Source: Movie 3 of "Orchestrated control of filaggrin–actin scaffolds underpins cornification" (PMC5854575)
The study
The authors use confocal and super-resolution microscopy on human epidermis and cultured keratinocytes to study how filaggrin, a skin barrier protein stored in keratohyalin granules, is organised while the cells differentiate. Raising calcium in the medium ("calcium switch") drives differentiation.

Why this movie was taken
It is live imaging to accompany measurements on fixed cells. Normal human epidermal keratinocytes (neonatal, pooled donors) were antibody-labelled for filaggrin while alive, using a lipid carrier. Green is filaggrin (G-20 antibody, Alexa Fluor 488); blue is nuclei (Hoechst). Single panel, 3D reconstruction of confocal stacks, planes 300 nm apart, one stack per hour. Movie 3 covers the 24 h period after a second switch, from 1.5 to 5 mM calcium; Movie 2 covers the first, from 0.06 to 1.5 mM. No clock is visible in the first and last frames. Scale bar 20 µm.

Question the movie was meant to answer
What, if anything, happens over time to filaggrin-containing granules in live keratinocytes after calcium is raised?

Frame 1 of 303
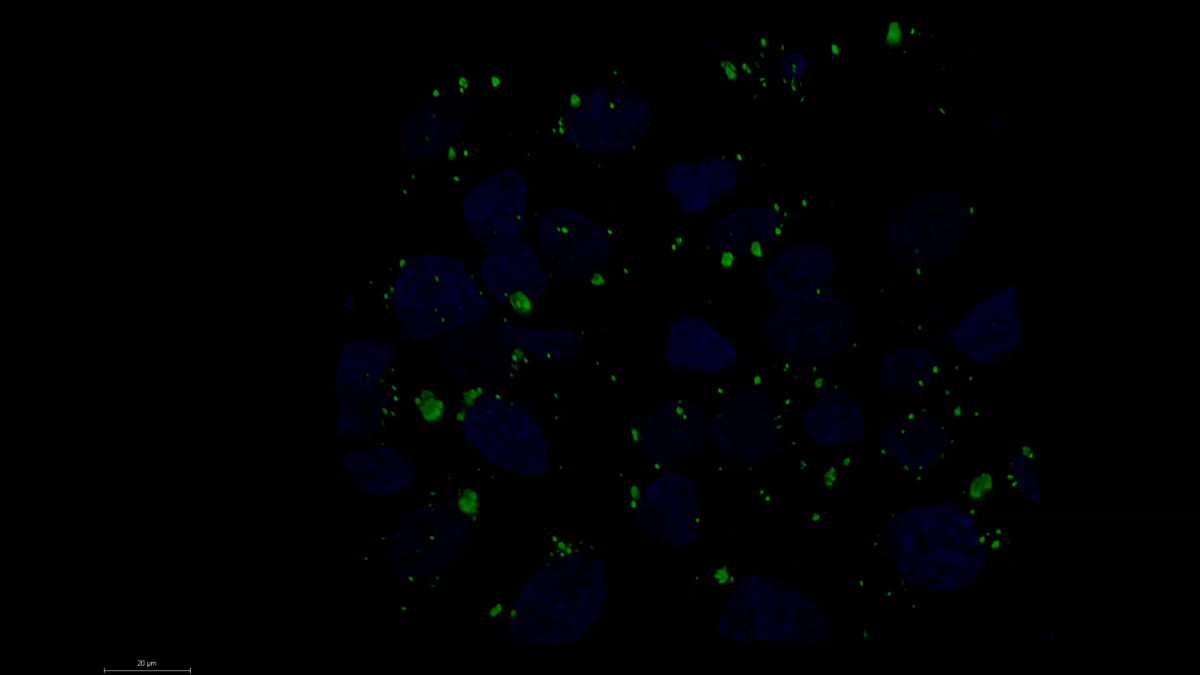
These human keratinocytes are being pushed along the path that builds the skin barrier. In epidermis, granular-layer cells make profilaggrin, a large histidine-rich precursor that collects in keratohyalin granules, which have no membrane and in other work behave like condensates. Later the precursor is dephosphorylated and cut into filaggrin, which bundles keratin as the cell flattens and loses its nucleus. Raised calcium promotes junctions, stratification and this differentiation programme. The step from 1.5 to 5 mM asks whether existing filaggrin granules grow, fuse, move or disperse.

The cells already hold filaggrin-positive bodies at the start, as expected after the earlier switch. Most are scattered submicron to micron-sized puncta, often gathered beside or over a nucleus. A few cells carry lumpy bodies about 5 µm across, some edged by smaller granules, which could be merging or merely clustered. One body by a nucleus has uneven internal labelling. Nuclei remain intact, and some appear to overlap at different depths, consistent with early layering, so most cells have not reached terminal denucleation. Granule load differs greatly between neighbours, probably reflecting uneven differentiation. Because a lipid carrier delivered the antibody, some puncta, particularly perinuclear clusters, could instead be antibody held in endosomes or lysosomes.

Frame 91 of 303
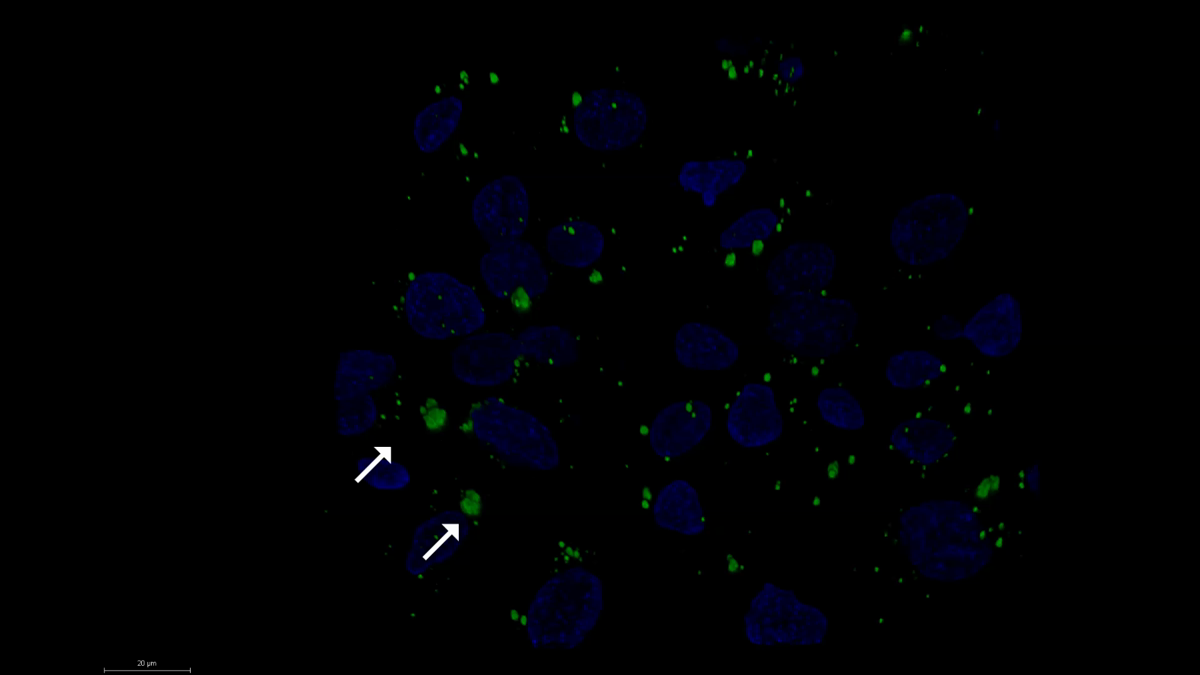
Filaggrin granules mostly persist between these two successive stacks, and no fusion or wholesale dispersal is visible. The two lumpy bodies that the authors' arrows seem to indicate keep their irregular outlines, and small granules still border the upper one without visibly rounding into it. That argues against rapid liquid-like merging and fits clusters of separate bodies or stiff material; in other work maturing granules grow more viscous and are caged by keratin (PMC12468283). Change is local: most granules shift by only a micron or two, a cluster beside one elongated nucleus becomes sparser or dimmer, the body with the uneven interior looks more compact and even, and an isolated body at the upper edge dims. Transport, cell movement or a change in depth could explain these.

The nuclei change more. Nearly all shrink, by about 13% of projected area in the median and by about half in a few, while Hoechst staining per area rises by nearly half and chromatin texture sharpens. Better dye loading would not shrink an outline, so contraction or chromatin compaction is likelier. Nuclei also shrink in the companion movie of the first calcium switch, so this is not particular to 5 mM and could be a general stress of handling or imaging. Nuclei persist, so denucleation is not evident, and the stable puncta do not rule out antibody trapped in endosomes.

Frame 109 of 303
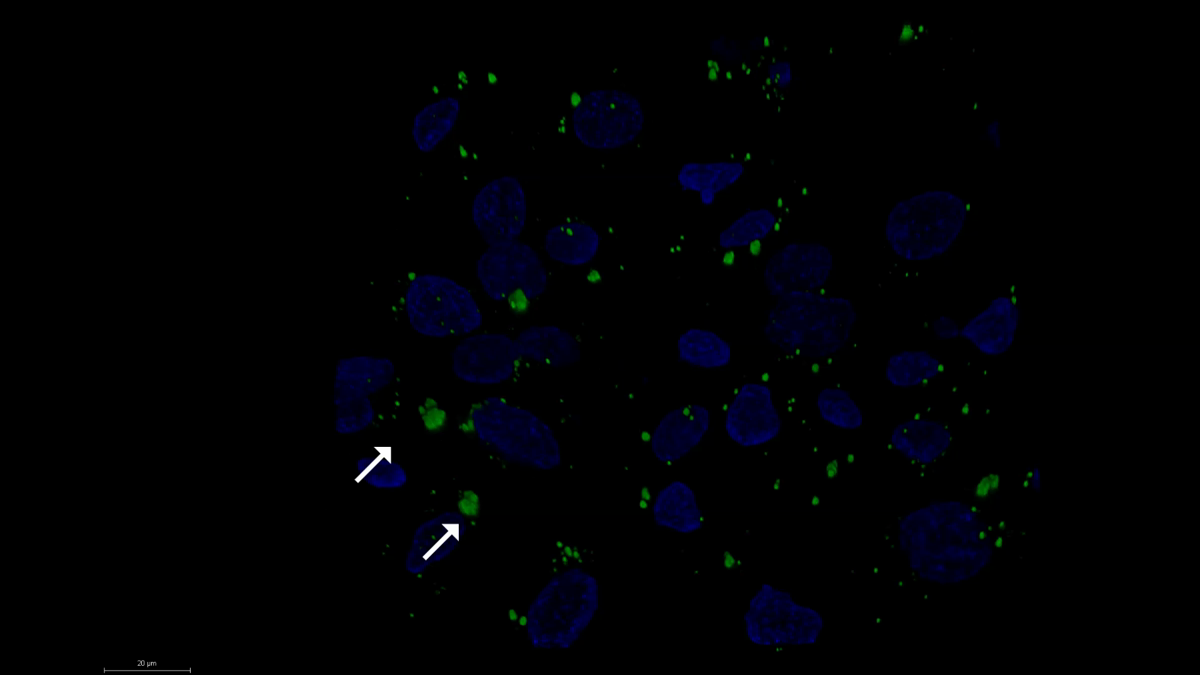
Most keratinocytes keep their filaggrin granules in place over what is a single stack interval. A triplet between nuclei holds its spacing, the two larger granules beneath one elongated nucleus stay separate, and the arrowed bodies remain lumpy. Even touching or closely spaced granules therefore show no coalescence on this timescale, consistent with slow material or physical separation, perhaps by the keratin network.

Nuclear shrinkage continues across the field, with most nuclei losing a further 6–11% of their projected area. One central nucleus goes further: it loses about a quarter, narrowing from roughly 14 to 12 µm, and stains more strongly. A shared contraction or compaction therefore seems to be under way, with this cell ahead of the rest, although reorientation of its nucleus could add to the effect. No granules lie close to this nucleus, so nothing links its shrinkage to filaggrin release.

At the culture's upper edge, a granule cluster and the neighbouring small nucleus shift together, suggesting movement of the whole cell. Two puncta become visible beside a nucleus on the far side; new assembly, transport or a depth change could explain them.

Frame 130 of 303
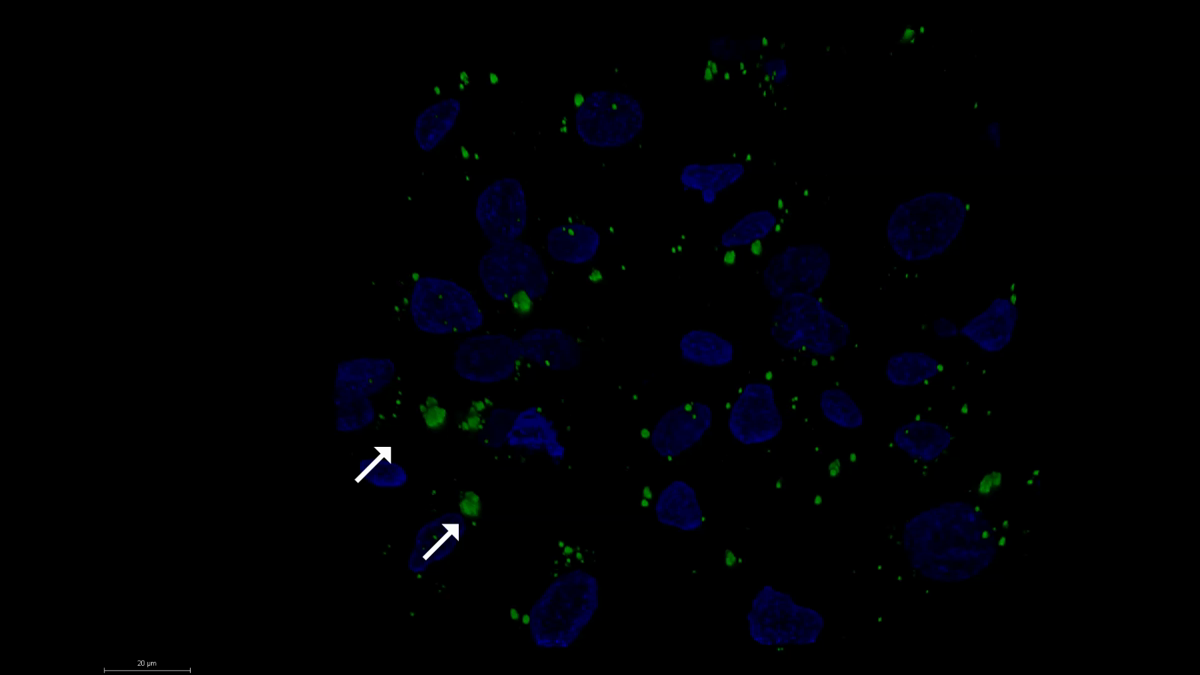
One keratinocyte's nucleus collapses abruptly, between two successive stacks. The large elongated nucleus beside the upper arrowed body had been smooth and about 23 µm long. It is now an irregular, strongly Hoechst-stained clump roughly 15 µm long, with uneven chromatin and a projecting lobe. A smooth, weakly stained oval now shows at its granule-facing end, probably a second nucleus that it had been covering, though it could be a part left behind. The collapse fits chromatin condensation with nuclear breakdown, as in cornification or apoptosis; in differentiating rat keratinocytes some nuclei shrink within about 40 min before they are degraded (PMC8184862). Early mitosis is less likely given the irregular outline, but isn't excluded.

Unlike the earlier shrinking nucleus, this one lies against a filaggrin cluster, whose visible area more than doubles and now includes small satellites. Local granule fragmentation or release could be linked to the collapse, but the nucleus may simply have uncovered granules it hid. One coincidence cannot show cause.

A pale nucleus across the field loses about 17% of its area and turns angular, with chromatin gathering into coarse patches, and only small puncta lie near it. Elsewhere nuclei shrink slightly and granules, including both arrowed bodies, largely hold their form, so these larger changes are cell-by-cell events rather than a synchronous response.

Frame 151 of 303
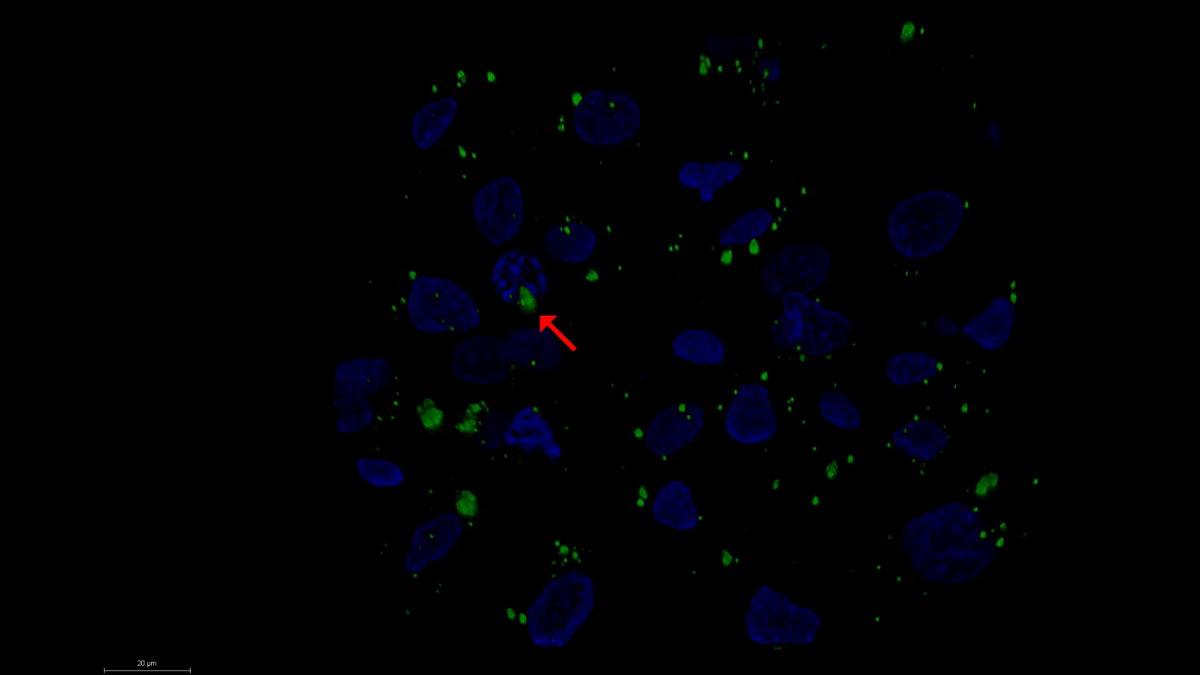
Two more keratinocyte nuclei now show marked condensation within one stack interval, only one of them beside a large filaggrin body. The first had a smooth nucleus about 16 µm across, which shrinks to roughly 12.5 µm as its chromatin gathers into a coarse, strongly stained network with dark gaps. The adjoining body, a compact lump at the nuclear edge, becomes a tapered wedge overlapping the condensed chromatin; the authors' red arrow marks it. The second is the pale nucleus across the field that had turned angular: its chromatin now forms a thick strand and coarse patches inside a crumpled outline, with only small puncta beside it.

The marked body could be deforming as the nucleus contracts, or pressing into it, as viscous keratohyalin granules deform nuclei in other work (PMC12468283), but the projection cannot show whether filaggrin has entered the nucleus. Early prophase could also give this chromatin pattern, as could apoptosis or the start of cornification.

The nucleus that collapsed earlier remains an irregular clump, without resolving into a metaphase plate or daughter nuclei, which makes mitosis less likely there. Two of the three condensing nuclei lie next to large filaggrin bodies, but the third does not, and the other large bodies, including both marked earlier, sit unchanged. A large body is therefore neither necessary nor sufficient for condensation.

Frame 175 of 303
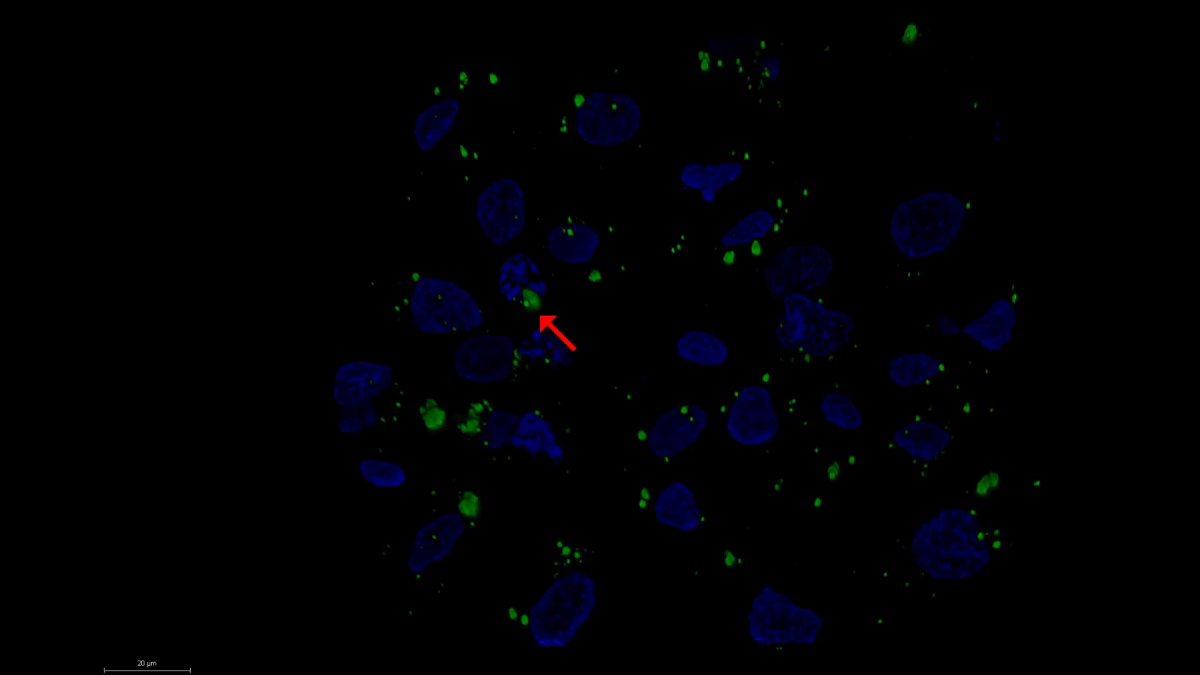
Three more keratinocyte nuclei now condense or break up, all within one stack interval. The smooth, weakly stained member of an overlapping pair below the arrowed cell has broken into coarse chromatin clumps, while its partner stays smooth. Filaggrin puncta again line the side facing that partner; a similar group was visible there two stacks earlier, so they were probably hidden or out of view in between rather than newly formed. A large nucleus on the far side, more than 100 µm from the arrowed cell, loses about a fifth of its area and gathers its chromatin into strands, and one nucleus at the opposite edge of the culture does the same. Both keep a continuous outline, and the granules beside them stay separate.

The arrowed nucleus continues to condense, narrowing from about 12.5 to 11 µm as its chromatin separates into blocks. Its filaggrin body becomes shorter and blunter and sits in a gap in the chromatin edge, consistent with deformation or local nuclear breakdown, though not proof of entry.

No metaphase plate or daughter nuclei appear, which favours cornification or apoptosis over mitosis. Because the condensing nuclei are spread right across the culture, a purely local trigger is unlikely; the calcium step, a shared differentiation stage or a field-wide stress such as Hoechst phototoxicity is more plausible. Most other large filaggrin bodies remain intact.

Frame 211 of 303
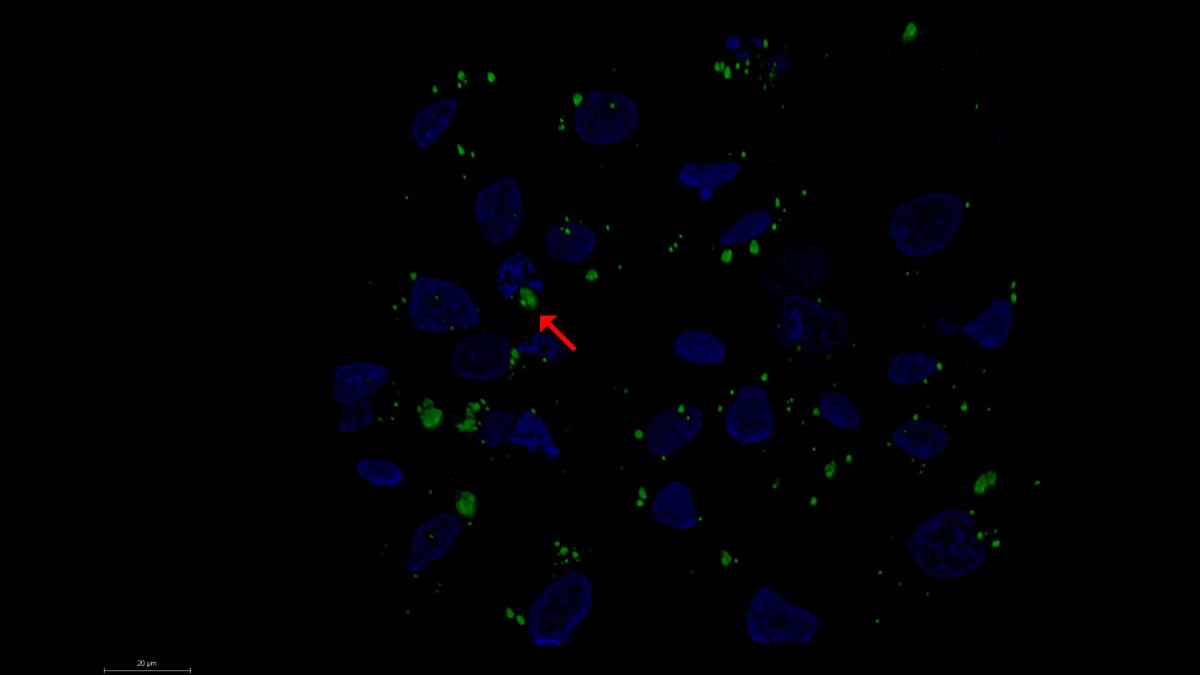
Another keratinocyte, at the culture's upper edge, undergoes nuclear breakdown. Its faint nuclear material is replaced within one stack interval by strongly Hoechst-stained pieces, which by the next stack are rounding into separate bodies up to about 3 µm across, while its filaggrin granules regroup roughly 4 µm closer. This fits contraction of a dying or cornifying cell that draws its granules inward, though overlapping nuclei or tilting could contribute. Lying about 75 µm from the arrowed cell, it adds to the evidence against a purely local trigger, but phototoxicity remains possible.

The arrowed nucleus stays in blocks, with its filaggrin body still lodged at the edge. The fragmented nucleus below it draws its scattered clumps into a tighter arc. Neither forms a metaphase plate, which further disfavours normal mitosis. Beside that arc, an elongated punctum becomes one rounder granule, which could be a local merger or a change in orientation.

Several disrupted nuclei now lose Hoechst signal. The crumpled far-side nucleus and the large condensed one each lose about 30%, and the pale nucleus overlapping the crumpled one dims by 45%, while most intact nuclei, including near neighbours, lose only a few per cent. DNA loss or leakage could cause this selective fading, although a local depth change is possible, especially as puncta below the crumpled nucleus fade too. Elsewhere, a granule appears beside a small intact nucleus, by assembly, transport or a depth change, and most granules remain unfused.

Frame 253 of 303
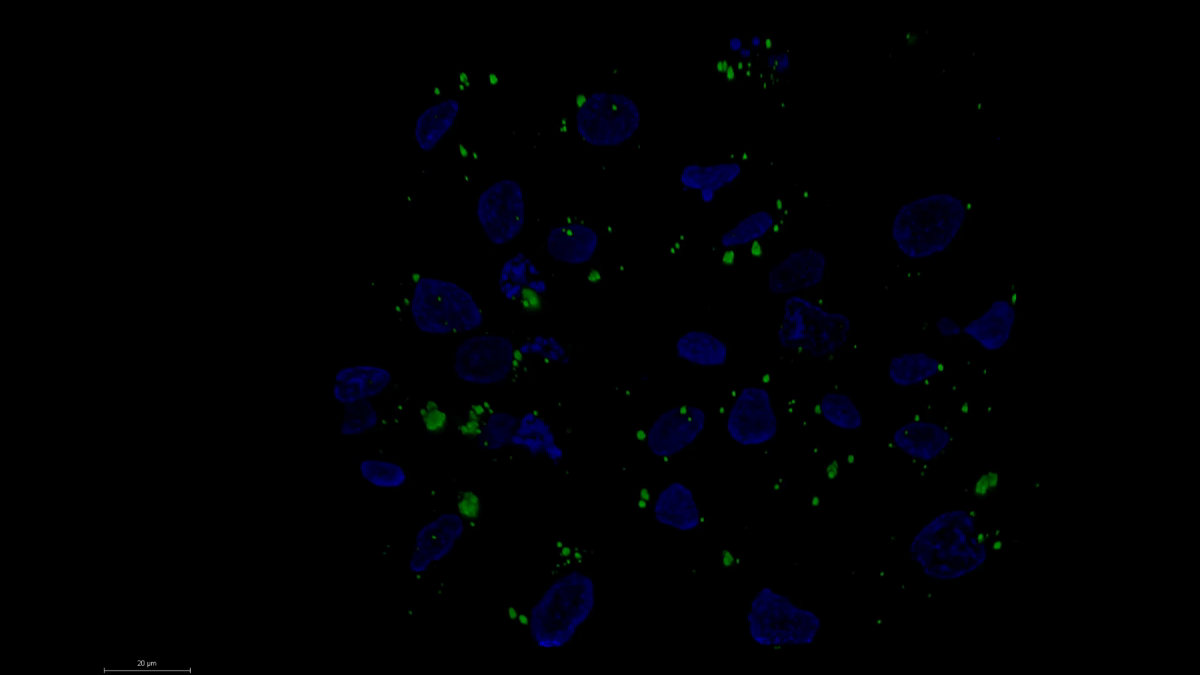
Nuclear breakdown nearly halts over these two stacks. Nuclear areas change by only about 2% and then less than 1%, and no further nucleus collapses. The clearest change is in the upper-edge cell, whose remaining irregular pieces round into a few small, separate balls. That resembles apoptotic chromatin, although cornification also condenses and degrades nuclei. The first collapsed nucleus and the arc of clumps below the marked cell hold almost the same form, and the strand-filled nuclei stay as they were. None re-forms or divides.

Filaggrin bodies outlast this breakdown. The marked body stays wedged in its gap in the chromatin, and the granules beside the other broken nuclei neither disperse nor fuse, so nuclear collapse does not trigger prompt, wholesale granule dissolution here.

One isolated body near the upper edge loses about 85% of its signal and stays faint. Dissolution or processing that removes the epitope could explain this, but its signal had already swung up and down between earlier stacks, so movement out of the imaged depth is at least as likely. The pale far-side nucleus that had dimmed shows a clear outline again but remains smaller than before, so it has probably compacted; a depth change alone would not readily explain the lasting loss of area.

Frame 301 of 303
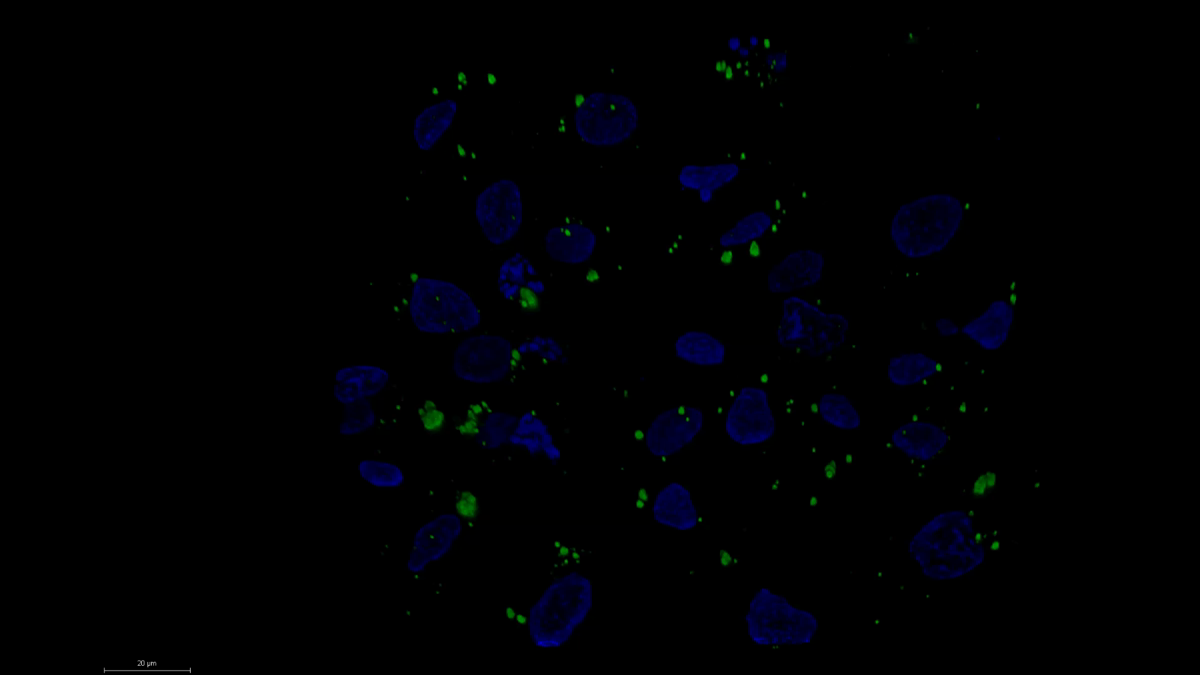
The keratinocytes end the movie in a nearly static state. Only one new stack is shown here, and in it nuclear areas change by less than 1%, no further nucleus collapses, and the broken ones neither recover nor divide. Chromatin in the first collapsed nucleus stays in coarse, strongly stained strands, and the marked nucleus stays in blocks with its filaggrin body still lodged at the edge. DNA removal, the final step of denucleation, is at best partial: since the last breakdown began, the disrupted nuclei have lost roughly 10–40% of their Hoechst signal, against about 6% in most intact ones. Fast collapse with slower DNA loss also occurs in human epidermal equivalents, where Hoechst signal leaks from the nucleus within minutes of cell flattening and then declines slowly (PMC7099034).

The large filaggrin bodies keep their outlines, and neighbouring granules stay separate. One punctum brightens next to a granule at an intact nucleus on the far side, but it has come and gone in earlier stacks, so a depth change is likelier than growth.

In other work, acidification disperses filaggrin condensates in vitro and is needed for nuclear DNA degradation during cornification (PMC12468283). Granule persistence here suggests that these cells stopped short of that stage or died by apoptosis, or that bound or endosome-trapped antibody keeps the bodies visible. The movie links some filaggrin bodies with nuclear breakdown, but not causally.

